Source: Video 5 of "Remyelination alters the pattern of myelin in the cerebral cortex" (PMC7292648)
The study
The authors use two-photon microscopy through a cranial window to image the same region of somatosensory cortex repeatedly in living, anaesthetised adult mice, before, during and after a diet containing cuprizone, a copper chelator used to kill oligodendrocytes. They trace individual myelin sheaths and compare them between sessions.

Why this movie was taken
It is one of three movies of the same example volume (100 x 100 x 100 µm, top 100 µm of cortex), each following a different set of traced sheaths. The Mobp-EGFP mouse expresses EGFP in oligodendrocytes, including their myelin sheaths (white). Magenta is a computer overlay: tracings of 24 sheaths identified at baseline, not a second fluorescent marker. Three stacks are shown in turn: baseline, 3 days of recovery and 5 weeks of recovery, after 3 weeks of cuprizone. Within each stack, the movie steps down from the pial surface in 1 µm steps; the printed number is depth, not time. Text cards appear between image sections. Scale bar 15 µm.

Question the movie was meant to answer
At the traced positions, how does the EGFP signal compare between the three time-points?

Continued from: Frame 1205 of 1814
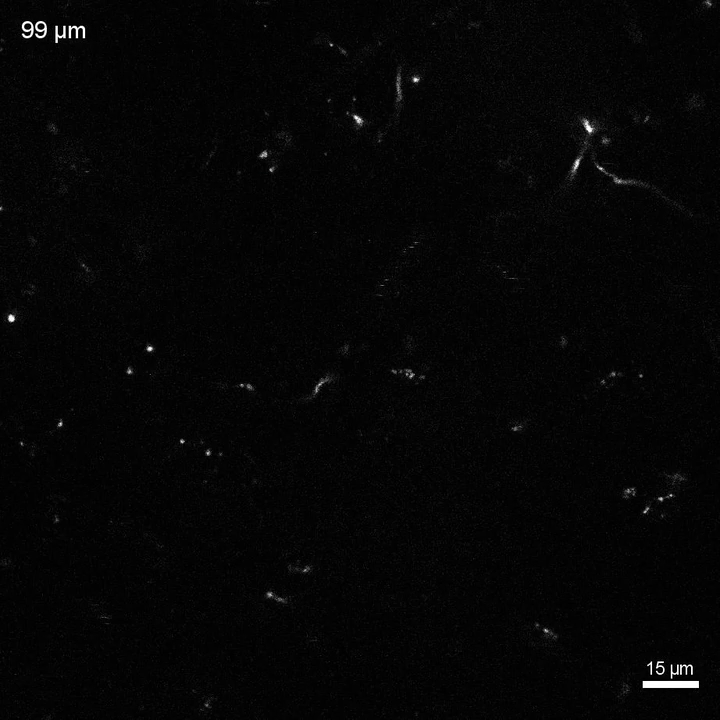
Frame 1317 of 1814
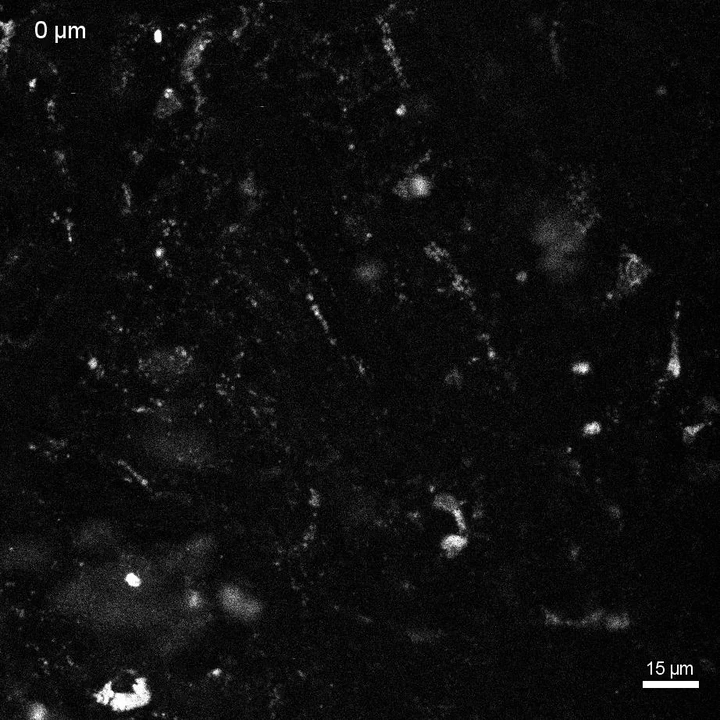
Five weeks after cuprizone ended, the cortex has had time to rebuild myelin. From other work, surviving precursors begin differentiating within days of the drug's removal, and a new oligodendrocyte forms its sheaths within a few days. The deeper planes can therefore show whether new cells re-cover the paths stripped at 3 days or leave them bare. The card's "Lost" is still the authors' label, not evidence of either outcome.

The pial surface cannot answer this, because no traced sheath reached it at baseline. Its cells look granular and irregular: one bright body has clumped signal around a dark, nucleus-sized centre, and other granules line up in broken rows. These are probably macrophages loaded with autofluorescent material and elongated meningeal or perivascular cells, not re-forming sheaths, which should be smooth and even. The surface pattern differs from 3 days, but cell turnover or a slightly different starting plane could each explain that.

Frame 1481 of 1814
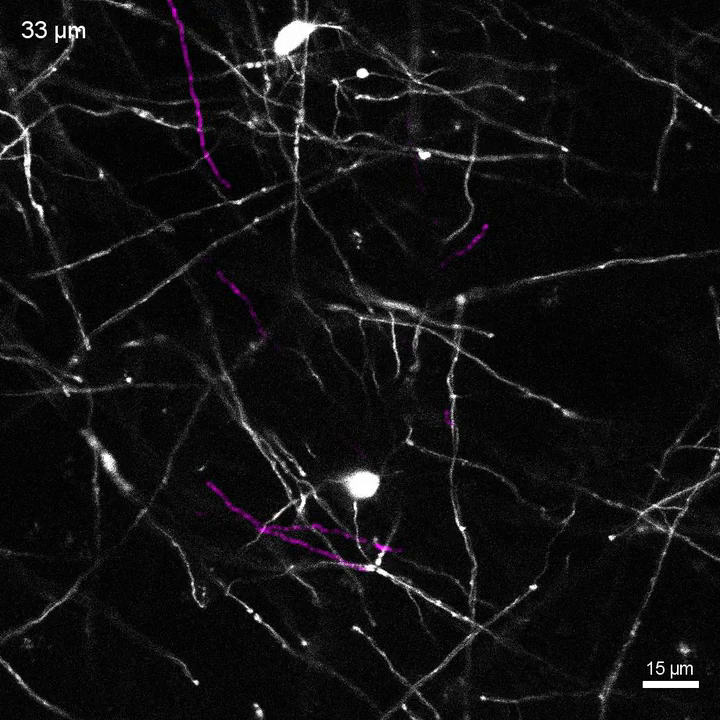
Five weeks after cuprizone, oligodendrocytes populate this cortex again, but they are not re-covering the stripped paths seen so far. From 11 to 33 µm, most tracings still carry no clear EGFP of their own, although EGFP showed along much of them at baseline. Sharp untraced sheaths cross or pass close by, so depth and dim signal cannot explain the gaps.

One soma fills by 27 µm and another by 33 µm. Both are smooth, bright and process-bearing, unlike the granular surface cells. They are probably oligodendrocytes that matured during recovery, because neither position held a soma at baseline or at 3 days. The round body left by the shallow baseline oligodendrocyte is gone, which fits death and clearance.

Beneath the deeper soma, a thin process descends to a junction where two bare traced paths end and bright untraced EGFP continues along nearly the same course. This cell may therefore maintain a sheath right beside a lost one. New myelin may depend on where each cell's processes reach axons, rather than on where sheaths were before.

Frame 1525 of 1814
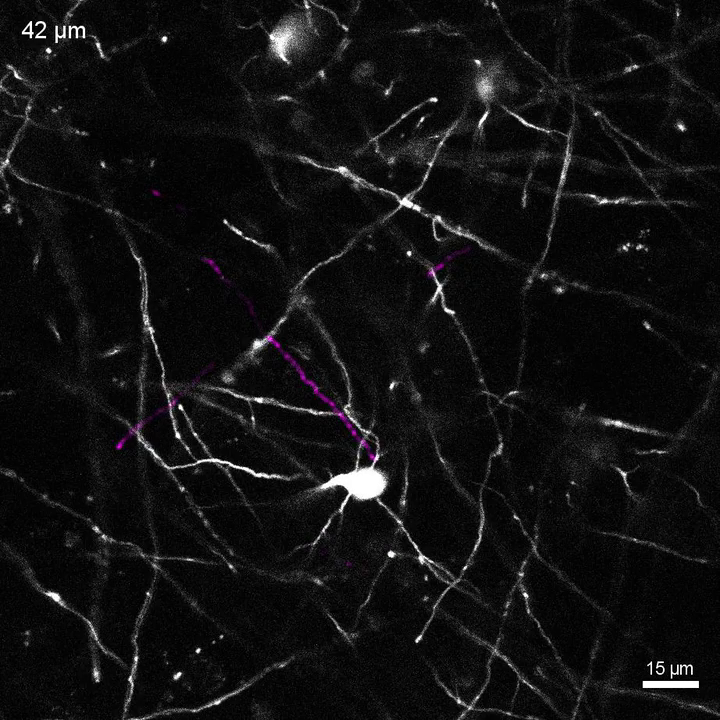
An oligodendrocyte is wrapping axons around a stripped path without re-covering it. The deeper soma is in full focus by 38 to 42 µm, with one thick arm and many fine branches, supporting my reading of it as an oligodendrocyte. At 40 to 42 µm its arm leads toward a long EGFP fibre, probably a sheath it maintains, although the join is blurred.

A traced path slopes down to end right beside this soma. Thin processes rise past its end and join other fibres, yet EGFP along the path itself is no higher than in the tissue on either side. Reach alone therefore does not explain the gap, which qualifies my last suggestion; the axon's state or its readiness for wrapping may also matter, and both are unlabelled.

Elsewhere a forked EGFP fibre meets the end of a short tracing, perhaps a sheath beside a lost one. A third soma emerges by 42 µm in the place of the bright oligodendrocyte of 3 days, so that new cell has probably lasted, while the shallower soma blurs with depth.

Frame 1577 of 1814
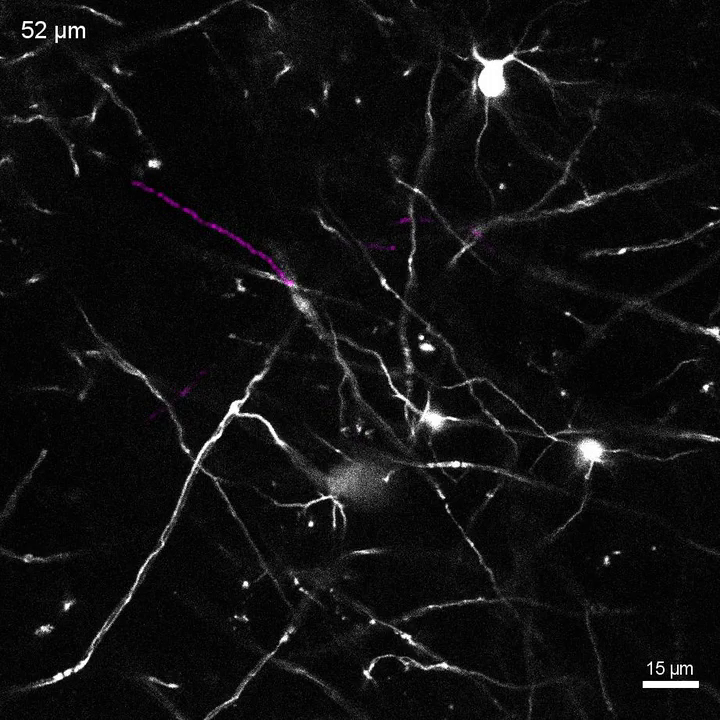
Oligodendrocytes are supplying myelin close to stripped paths, and one link is now clear. An arm from the soma in focus at 42 µm descends and by 50 to 52 µm meets a long EGFP fibre side-on at a bright swelling. This is probably the cytoplasmic bridge to a sheath the cell maintains, and it differs from the fibre I linked to the cell at 42 µm.

A long traced path carries no clear EGFP for most of its length, yet it ends where a bright untraced fibre begins or passes by. A thin branch of that fibre curves at 50 to 52 µm to a soma just entering focus, which may supply it. This soma lies where a baseline oligodendrocyte sat and where a stripped, round body remained at 3 days, so it is probably the same cell, a survivor whose arms have regrown. At baseline a fibre from it reached nearly the same point.

The third cell, now filled and many-armed, is the one that was new at 3 days. Another small soma beside the entering one had no earlier counterpart and is probably new. Short tracings just entering are still ambiguous, one overlapping an EGFP fibre.

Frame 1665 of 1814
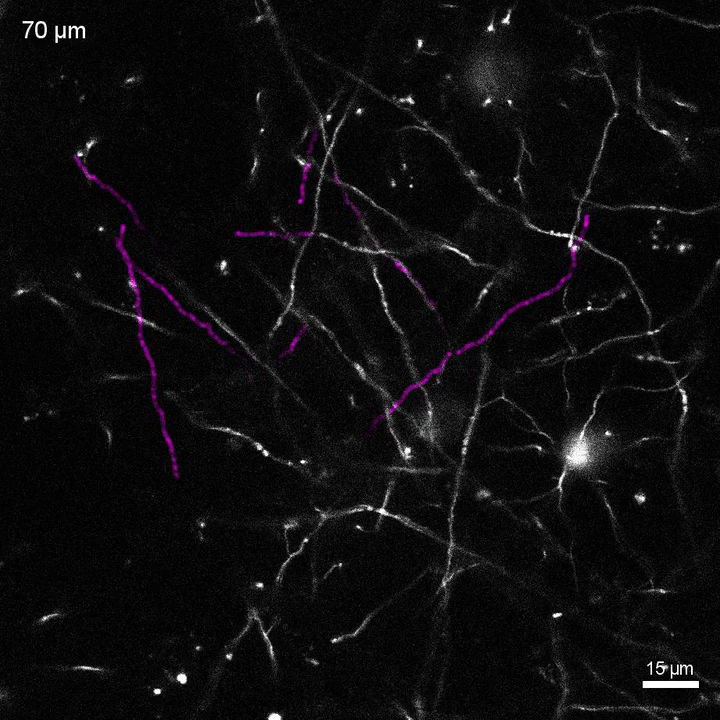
Oligodendrocytes hold sheaths right up to the edges of lost ones while most stripped paths stay bare. The probable survivor entering at 52 µm is a full, round soma by 55 to 61 µm and has arms again, unlike the bare body at 3 days. One arm meets a sheath at a swelling, and another rises to a bright fibre that begins where a tracing ends and overlaps its tip at 58 to 61 µm. That is the clearest sign so far that a cell supplies myelin beside a lost position. A fainter fibre ran along this course at 3 days, and EGFP did at baseline, so the sheath may have been spared and reconnected rather than added.

The short tracing I left ambiguous at 52 µm is mostly bare; a fibre linked to the upper cell overlaps it only near one end. By 70 µm the long tracing and the two diverging ones cross dark tissue for most of their length, and another ends where untraced EGFP continues. One steep tracing looks brighter midway, so some EGFP there, from a replacement or a crossing sheath, cannot be excluded.

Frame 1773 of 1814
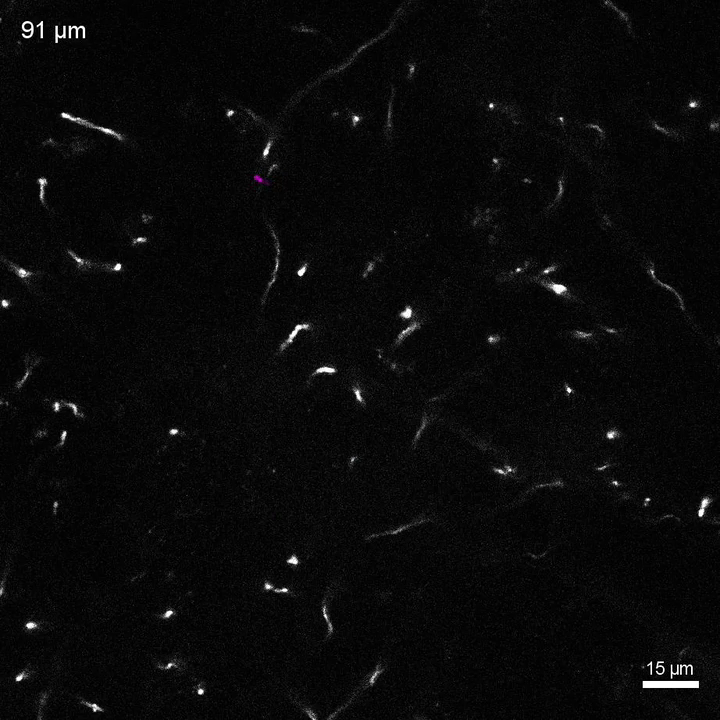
The deep cortex regains sheaths around many stripped paths, but little clear replacement on them. From 73 to 87 µm, the long tracing and several others still carry no continuous EGFP of their own, while sharp untraced fibres cross them or run beside them.

The steep tracing I left open at 70 µm is the main exception. Across 70 to 81 µm EGFP follows nearly its whole length, within about 1 µm, where there was almost none at 3 days. It is dimmer than at baseline and runs on beyond the lower end as a long fibre. A new sheath with a different end point has probably re-covered this position, though a sheath on an adjacent axon would look similar.

The round oligodendrocyte soma blurs by 77 to 81 µm, and no compact soma is clear from 84 to 91 µm, so the deep parent cells seen at baseline have no obvious replacements there. Shallower cells probably supply some deep fibres. At 91 µm, untraced fibres approach the last, steep tracing's tip from both sides without clearly covering it; the sparse field largely reflects depth.

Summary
Cortical oligodendrocytes each maintain several myelin sheaths through thin processes, and loss of a parent cell probably removes its sheaths together. At baseline, oligodendrocytes occupy several depths and EGFP runs along the traced sheaths as they pass through focus. Some tracings meet untraced EGFP end to end, perhaps neighbouring sheaths on one axon.

At 3 days of recovery, after 3 weeks of cuprizone, traced paths are almost all bare from the shallow layers to about 93 µm, and the baseline somas at 76 to 91 µm are gone. One shallow cell has probably left a round, process-free body, and another, near 60 µm, is stripped in place. Repair overlaps with this loss: a bright, branched oligodendrocyte at 45 to 60 µm stands where baseline had none. Some untraced sheaths are spared, but many appear new.

By 5 weeks that new cell remains, three more probable new ones have joined it in the upper 70 µm or so, and the stripped cell near 60 µm bears processes again. Myelin is plentiful, yet most of these traced paths remain bare. Axons are unlabelled, so some may have been lost. Changes within each stack reflect depth, not time.

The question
EGFP lies on about 82% of traced positions at baseline, against 17% just beside them. At 3 days it lies on about 4%, no more than the 3% beside them. At 5 weeks it lies on about 20%, against 12% beside them, so little has returned beyond chance crossings. EGFP was read beneath the overlay, and sharp nearby fibres in both later stacks argue against poor focus or dim signal.

The movie answers clearly for the overall pattern, loss without return at most positions, but less surely for every sheath. One steep tracing near 70 to 81 µm carries EGFP along nearly its whole length at 5 weeks, and a few others overlap it in part. The authors chose this set as "lost", so it cannot show what fraction of all sheaths returns; a sister movie of this volume follows sheaths they scored as replaced.

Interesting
1. At 5 weeks, oligodendrocytes sit beside stripped paths without covering them (38 to 61 µm). Reach alone may not decide placement. In other cortical work, isolated sheaths were rarely restored while most sheaths in continuous stretches were (PMC7525521), so this set may be rich in isolated ones; the axon may instead be gone or unreceptive. I am fairly sure of the proximity, unsure of the cause. Label axons in a second colour and compare isolated with flanked sheaths.

2. Some EGFP stops almost exactly where a bare tracing begins (30 µm at 3 days; several places at 5 weeks). Neighbouring sheaths on one axon may have different parent cells and fates. The new cell's process joins the stretch at 30 µm, so a "spared" neighbour may already be a replacement. Confidence is moderate that boundaries are real, low that axons are shared. Label axons and nodal proteins, and image daily through early recovery.

3. One oligodendrocyte near 60 µm keeps its place in all three stacks, stripped at 3 days and process-bearing at 5 weeks. It may be a survivor that regrew arms, although nearly all oligodendrocytes at this stage were newly formed in other work (PMC12784134), and a replacement at the same spot is possible. Tag mature cells before cuprizone and follow them. The lack of somas at 84 to 91 µm at 5 weeks is probably too small a sample to mean weaker repair, since superficial oligodendrocytes were fully replaced by then in that work.

